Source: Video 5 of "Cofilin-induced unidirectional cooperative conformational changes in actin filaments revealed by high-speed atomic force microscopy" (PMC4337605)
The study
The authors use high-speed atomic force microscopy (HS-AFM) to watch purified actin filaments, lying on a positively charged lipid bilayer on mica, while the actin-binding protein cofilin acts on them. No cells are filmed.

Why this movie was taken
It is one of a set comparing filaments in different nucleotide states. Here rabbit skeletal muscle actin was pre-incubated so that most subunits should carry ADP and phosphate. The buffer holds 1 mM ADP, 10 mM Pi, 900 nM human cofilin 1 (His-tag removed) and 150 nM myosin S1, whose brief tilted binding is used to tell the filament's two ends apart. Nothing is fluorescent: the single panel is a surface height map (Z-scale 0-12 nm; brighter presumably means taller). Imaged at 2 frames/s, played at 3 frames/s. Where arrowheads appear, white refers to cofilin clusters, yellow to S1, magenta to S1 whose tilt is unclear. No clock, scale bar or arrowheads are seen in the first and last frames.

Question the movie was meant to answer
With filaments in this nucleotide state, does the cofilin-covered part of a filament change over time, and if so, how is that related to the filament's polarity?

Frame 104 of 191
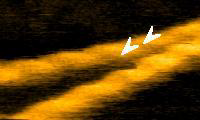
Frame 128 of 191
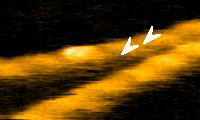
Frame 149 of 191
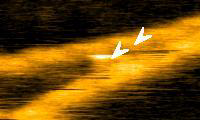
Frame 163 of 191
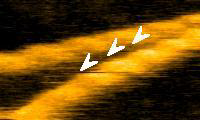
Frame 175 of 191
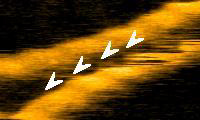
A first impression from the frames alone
Crossover shortening runs ahead of the height increase, one half helix at a time. Seen: the crossover next to the second mark shortens within seconds of that mark, but its crest stays nearly bare in height until about frame 130. The next crossover is already short by frames 128-149, while its crest becomes lastingly tall only near frame 165. The fourth repeats the order with a smaller lag. Known from other HS-AFM work: a bare half helix beside a cluster shortens before it gains cofilin. Inference: sparse cofilin, or twist passed on from the cluster, prepares a phosphate-rich half helix, and filling is the slow step. The lag of roughly 20 s for the second half helix makes the two stages separable here. Alternative: cofilin is bound early but on a filament face the tip reads poorly.

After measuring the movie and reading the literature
Actin twists tighter before cofilin visibly thickens it
Beside a growing patch of the protein cofilin, a stretch of actin filament was seen to shorten its helical repeat some 4 to 32 seconds before it became visibly thicker in 3 of the 4 shortening events measured, an order the authors already plotted for this very movie and timed in a later paper.

An actin filament is a two-stranded helix whose strands cross at regular intervals. Cofilin makes it about 2 nm thicker and each half helix about a quarter shorter. The reader proposed that, beside a growing cofilin cluster, shortening comes first and thickening later.

Two things could not be tested: whether the shortened stretch is truly free of cofilin, and whether the effect is absent on the barbed side, which these movies do not show. The order of events is therefore seen, and its cause is not.

I straightened the filament into a height map with arrowheads masked, and measured crest spacing and height. The order is clear in 2 of 3 half helices. The gap to crest B shortens at frame 83 and B's main rise comes at 121-146, about 19-32 s later. The gap to crest C shortens at 132-141 and C rises at 150, about 4-9 s later. The third, D, depends on the window chosen and may even rise first. Bare gaps further out never became this short, and a synthetic control did not create the effect. Of two other growth movies, Video 3 shows one shortening about 17 s before the rise; Video 4 shows only a crest already short while still low. In all, 3 of 4 shortening events support the order.

Several measurements speak against the simple reading. The gap to B was already partly short at the start. B rises slightly, relative to its neighbours, in the same scans as the shortening, and C's rise coincides with a second shortening step. The lag is long for B, shorter for C and unproven for D, so slow filling is not a general rule.

The likeliest cause is the authors' own: the cluster passes its tighter twist to the pointed-side neighbour, which cofilin then fills. The main rival is early, partial cofilin that crest height barely reports. Crest heights cannot decide between them, and simulations confine the twist change to one to three subunits.

None of this is new. Fig. 4C plots heights and spacings for this movie, the text states the order for the companion case, the Discussion raises vacant sites and unequal strands, and Fig. 6E draws the model. In 2024 the same group measured lags of about 0 to 5.5 s in 10 mM phosphate. B's longer lag here may reflect different conditions, which is inference from one filament.

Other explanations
1. Cofilin already partly or sparsely bound in the shortened half helix, on one strand or away from the crest, about 35%. For: B's relative rise at frame 85 in the same scans as the shortening, in 3 of 3 windows; C's rise with the second B-C step; the authors' vacant sites and unequal strands; local twist change. Against: B stays in the absolute bare range; seen for one crest only. Crest heights cannot separate this from the best explanation.
2. Measurement artefact (tip, arrowheads, drift, crest estimator), about 4%. For: colour-derived height, arrowheads near the filament, peak position errors up to about 2.5 nm stated by the authors, D's window dependence. Against: masking, local axis refit, negative synthetic control, similar authors' traces in nm.
3. Spontaneous bare fluctuation captured by cofilin, about 1%. Against: bare C-D never below 37.2 px in frames 75-125.

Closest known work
PMC4337605 (opened; source): this movie plotted in Fig. 4C, order stated for Fig. 4A; no explicit lag for 4C found.
PMC11296705 (opened), nearest other paper: Ngo et al. 2024, HS-AFM in 10 mM Pi; the bare half helix shortens before the saturated cluster grows, with Table 6 lags of 3.0, 5.5, 0.5 and about 0 s. Same claim; differs in 300 nM cofilin with ATP and Pi, and in lags shorter than the roughly 19-32 s of B here.
PMC7961102 (opened): simulated boundaries, twist changes over 1-3 subunits; disagrees on spread of supertwist.
Left as new: at most the coincidence of B's small relative rise with the shortening, in one crest.

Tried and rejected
Dynamic-programming crest tracking jumped between crests and was discarded. Greedy following merged C with B after about frame 145; its late values were discarded and crests re-measured between troughs. My earlier 'about 3 s' lag for D was dropped as window-dependent, and '2 of 2 movies' was narrowed to 1 of 2. Time zero of Fig. 4C was not aligned exactly with the movie. The second neighbour in Video 4 was not used because S1 sits there. The 2018 cryo-EM boundary paper was not found by title and is known here only through a reference list.

